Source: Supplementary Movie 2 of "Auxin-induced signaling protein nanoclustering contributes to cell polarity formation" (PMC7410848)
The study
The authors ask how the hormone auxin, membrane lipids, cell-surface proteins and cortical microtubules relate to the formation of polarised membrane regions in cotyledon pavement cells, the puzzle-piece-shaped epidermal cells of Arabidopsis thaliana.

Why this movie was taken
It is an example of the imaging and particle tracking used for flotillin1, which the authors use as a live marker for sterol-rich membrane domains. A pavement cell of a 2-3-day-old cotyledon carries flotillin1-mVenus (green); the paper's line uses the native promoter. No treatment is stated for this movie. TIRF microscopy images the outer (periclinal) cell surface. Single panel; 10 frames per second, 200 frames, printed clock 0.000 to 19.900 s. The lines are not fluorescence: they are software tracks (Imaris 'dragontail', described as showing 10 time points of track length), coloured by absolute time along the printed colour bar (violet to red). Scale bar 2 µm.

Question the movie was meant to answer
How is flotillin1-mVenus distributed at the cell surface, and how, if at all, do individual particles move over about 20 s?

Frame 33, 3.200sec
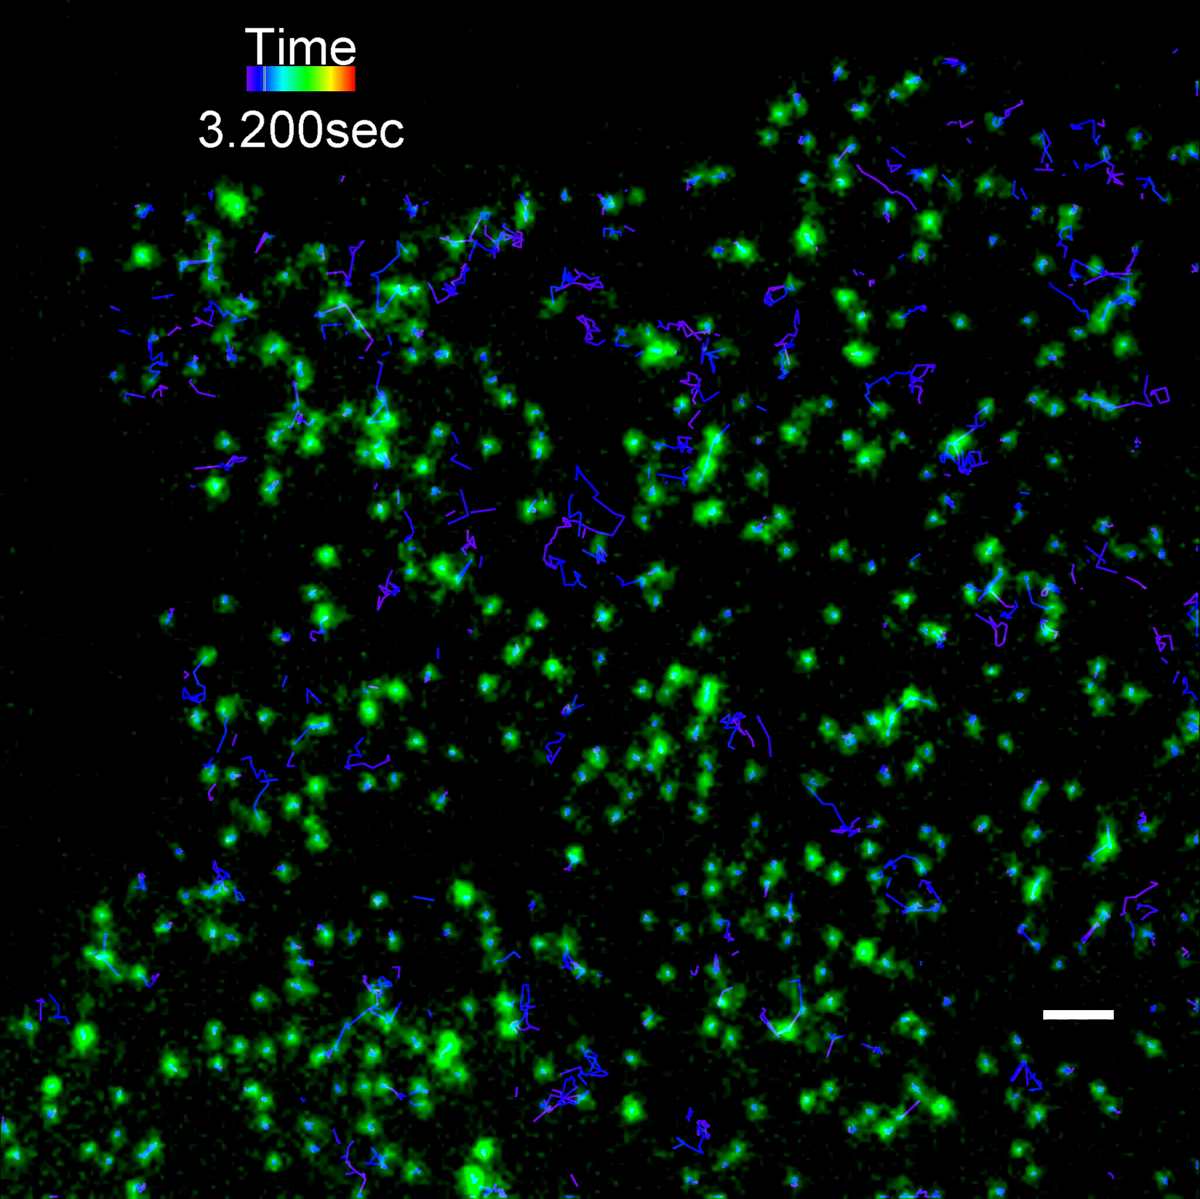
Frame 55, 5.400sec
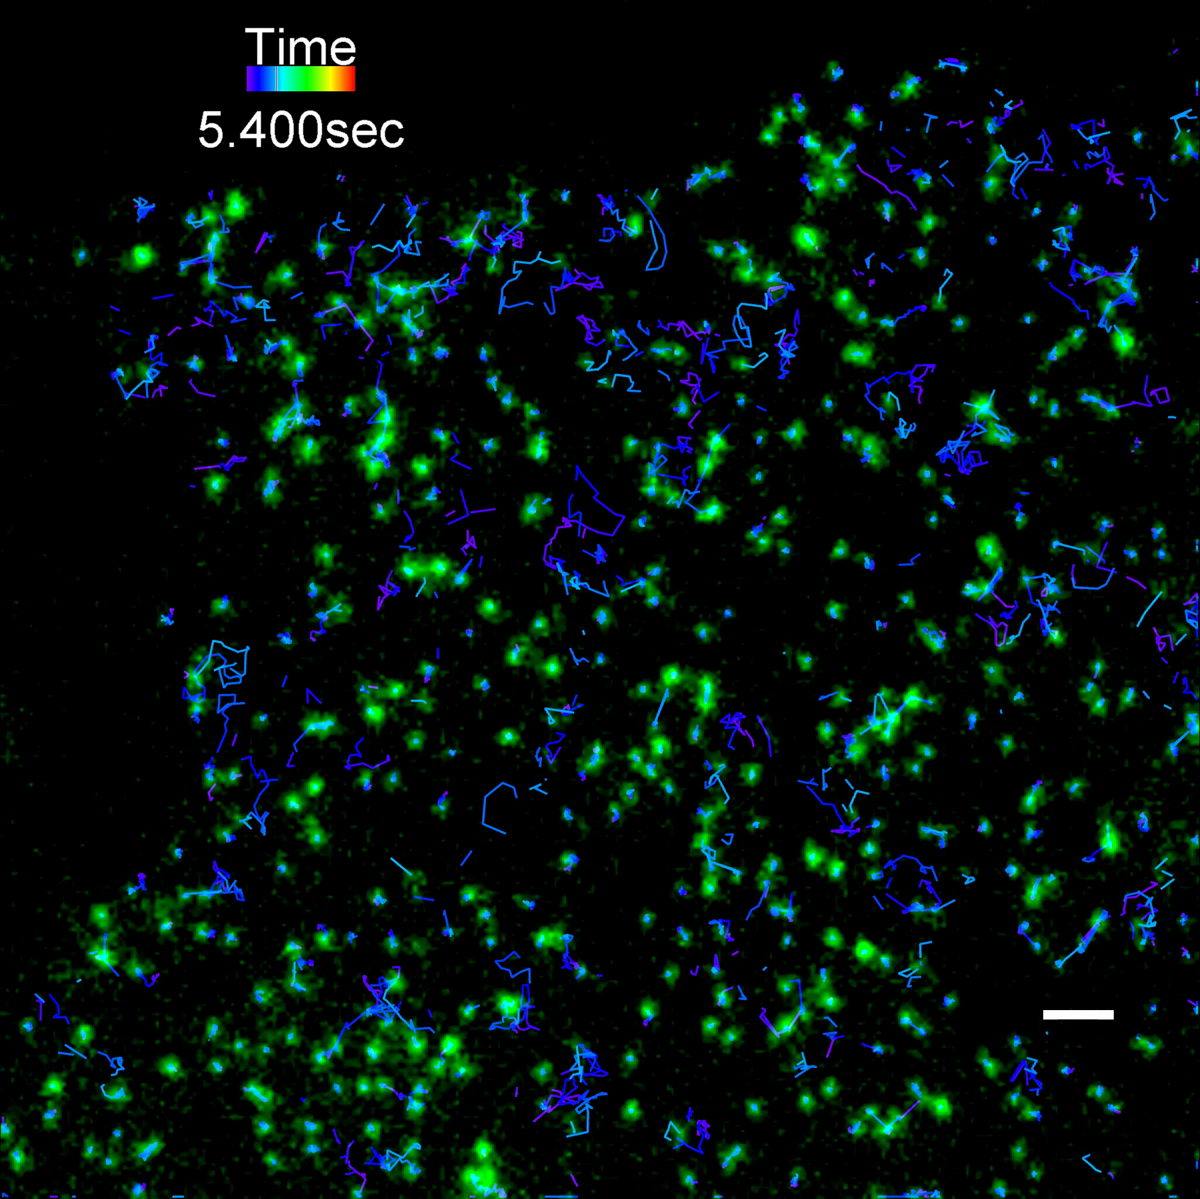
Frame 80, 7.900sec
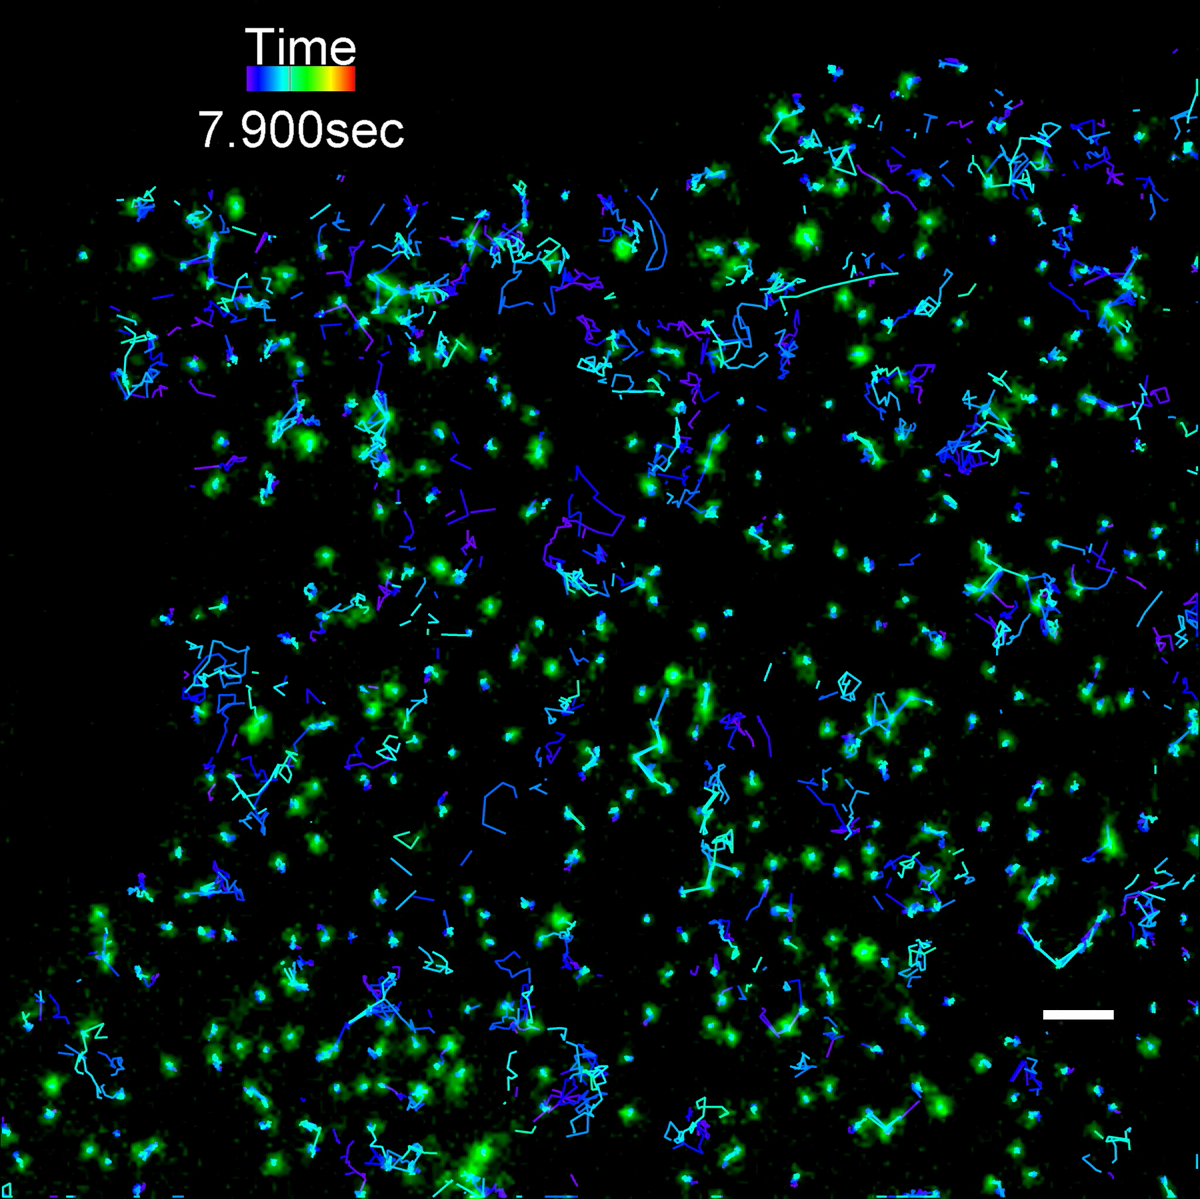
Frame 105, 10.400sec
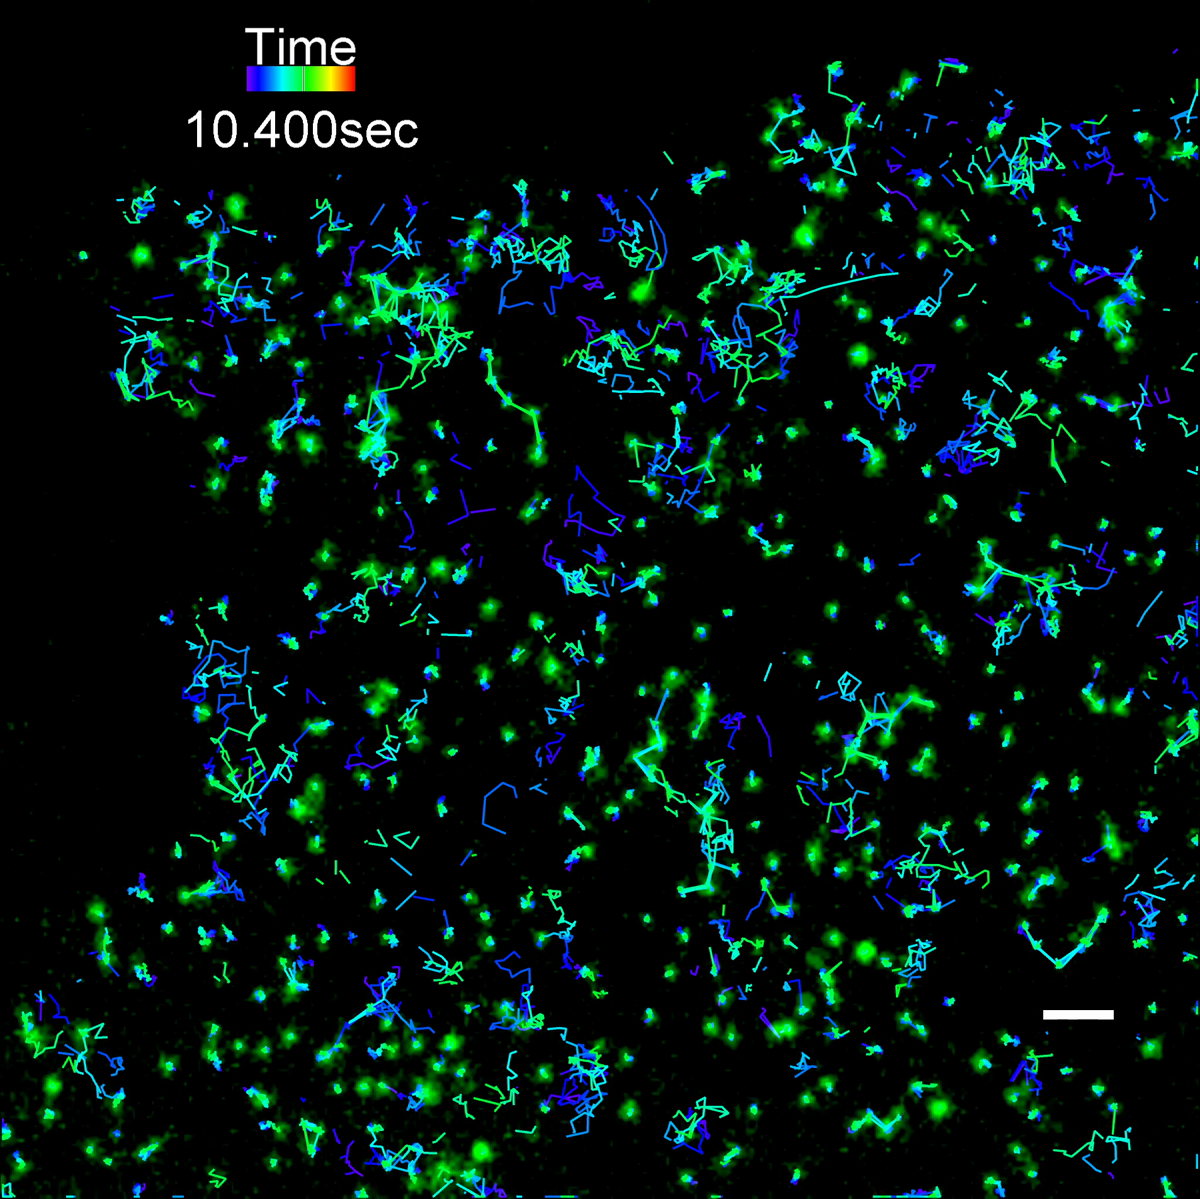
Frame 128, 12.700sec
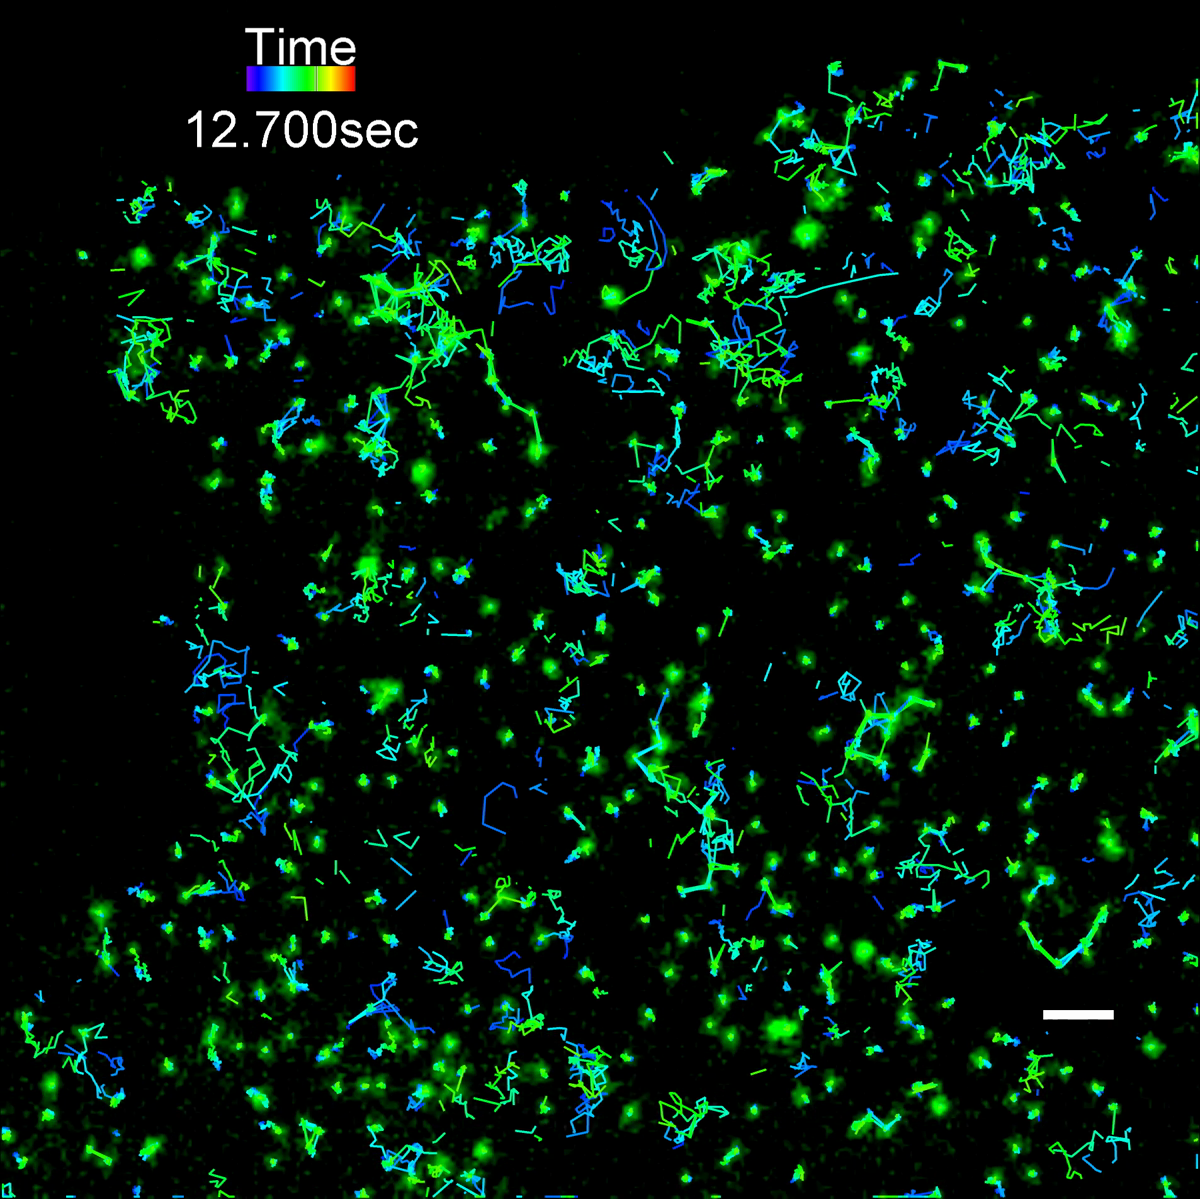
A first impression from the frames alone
Successive moving flotillin1 objects use one short corridor. Three long movements fall in the same narrow strip. A spot runs an arc out and back at about 3.2-4.7 s, and the bright cluster steps inward from 9.4 s. A third object, which the notes missed, shows an elongated spot on a new track at about 18.7 s. That track comes down from the margin and reaches the same crowded patch by about 19.3 s, covering roughly 3 µm. Most of the surface has only stationary clusters, so repeated use of one strip suggests a fixed route, such as an actin bundle or a thin cytoplasmic strand beneath the membrane, with the patch as a stopping place. The route is inference, since no filament is labelled and three events could coincide by chance.

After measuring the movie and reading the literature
Fast flotillin spots cross, no proven shared corridor
In one cell, three flotillin1-labelled spots really do shoot several micrometres through the same corner, but they enter and leave by different lines, and their paths overlap no more than the same paths turned at random in place.

The first reader proposed that three flotillin1-mVenus objects near the upper margin of this cell use one narrow corridor and stop at a crowded patch. All three objects are real. The corridor is not demonstrated.

With track lines masked, the green signal shows each object frame by frame, and kymographs give clean diagonal streaks. A leaves the margin, turns, and returns within 0.5 µm of its outward path for 96% of the way, then meets the bright cluster B. From frame 94 B passes A's turning point, waits about 3 s, then leaves down and left. C starts 2.4 µm to the right of A and covers 4.2 µm in 1.2 s. Drift is negligible.

The geometry argues against one route. A and C are never closer than 0.41 µm. Only one of three objects, C, heads for the patch; A stays 2.3 µm and B 1.5 µm away, and by then the patch is at 16% of its early signal against 36% for the field. Joint overlap matches that of the same paths rotated in place (p=0.46) or also shifted by 1 µm (p=0.15). The test is able to find a corridor: simulated runs on one straight line were detected in 95% of 40 trials. A curved or branched route was not simulated, and A's own retrace reached only p=0.07 under rotation in place.

Candidate long runs occur in every part of the field, and 42% of 152 share a 1-µm strip with a run at another time. That is more than a shifted null gives but not more than rotation in place: some places are mobile, without good evidence for shared lines.

Hints the other way remain. A dimmer object D, at frames 130-137, follows B's and then C's line; including it gives p=0.025 under one null and 0.125 and 0.165 under the others. D was added after looking. A short branched track stays possible.

Speeds to about 3.5 µm/s suggest carriers or streaming under the membrane, not diffusing membrane domains. This is inference: no actin, endosome or depth marker is present.

The paper pools motion into diffusion coefficients, and its flotillin1 cytoskeleton figures concern microtubules. Fast Flot1 motion is already published, with a 1.15 µm/s peak. Movie 3 is very probably a crop of this cell, so repetition is untested.

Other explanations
1. One actin bundle or thin strand used by successive objects, at least over about 1.5 µm near (650,265-325): about 15% for A-B-C-D. For: A's retrace, A-B contact, D on B's then C's line. Against: different entries and exits, A-B-C overlap at chance in a test that finds a simulated straight corridor, no strand in projections. A curved or branched route was not simulated. Untested: filament marker, latrunculin B.
2. A and B are one linked system (A joins B, or both ride one moving strand), so they are not two independent uses: about 40% as a contributor, not exclusive. For: A meets B at f48. Against: fusion and mere closeness cannot be told apart here.
3. Tracks join unrelated blinking fixed spots: about 5% for A, B, C (continuous streaks; but C has one 0.85-µm step); likely for some of the 152 automated runs and possible for dim D.
4. Drift: excluded for these runs. Focus change was not measured separately.
5. Patch as stopping place: not seen for A (nearest 2.27 µm) or B (1.46 µm); only C heads there, when the patch has mostly faded.

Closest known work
Nearest: PMC9127874 (opened): AtFlot1 in Arabidopsis leaf epidermis by TIRF tracking has two velocity peaks, 0.25 and 1.15 µm/s. Same: a fast Flot1 population. Differs: no shared routes in the passages read.
PMC7084554 (opened): Flot1-GFP long-distance (0.54 µm) and short-distance motion, sterol dependence. Shorter runs, no routes in the passages read.
PMC3953408 (opened): mitochondria turn around on circular F-actin bundles in Arabidopsis root hairs; resembles A's out-and-back, but other organelle and cell, actin labelled.
PMC6601011, PMC2694364: search results only, not opened.
Left as new: nothing established; A's out-and-back retrace is one event.

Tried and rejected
Time-block projections for a persistent strand: none seen. Tiles for a corridor hotspot: runs occur in all tiles. Global reuse: above the random-detection (0.46) and 1-µm shift (0.39) nulls, but not above rotation in place (0.59), so it shows mobile places rather than shared direction. Movie 3 as replicate: crop of this cell. Low-scale matches scoring above 1 in a check are flat-background artefacts. A check gave no output; its tests were redone in checks. My automated tracker caught parts of A, B and D but only the last part of C, so it undercounts long runs; A, B and C paths were therefore seeded by hand and refined by centroid. A's real out-and-back reached only p=0.07 under rotation in place, so that null alone is weak for two short paths.

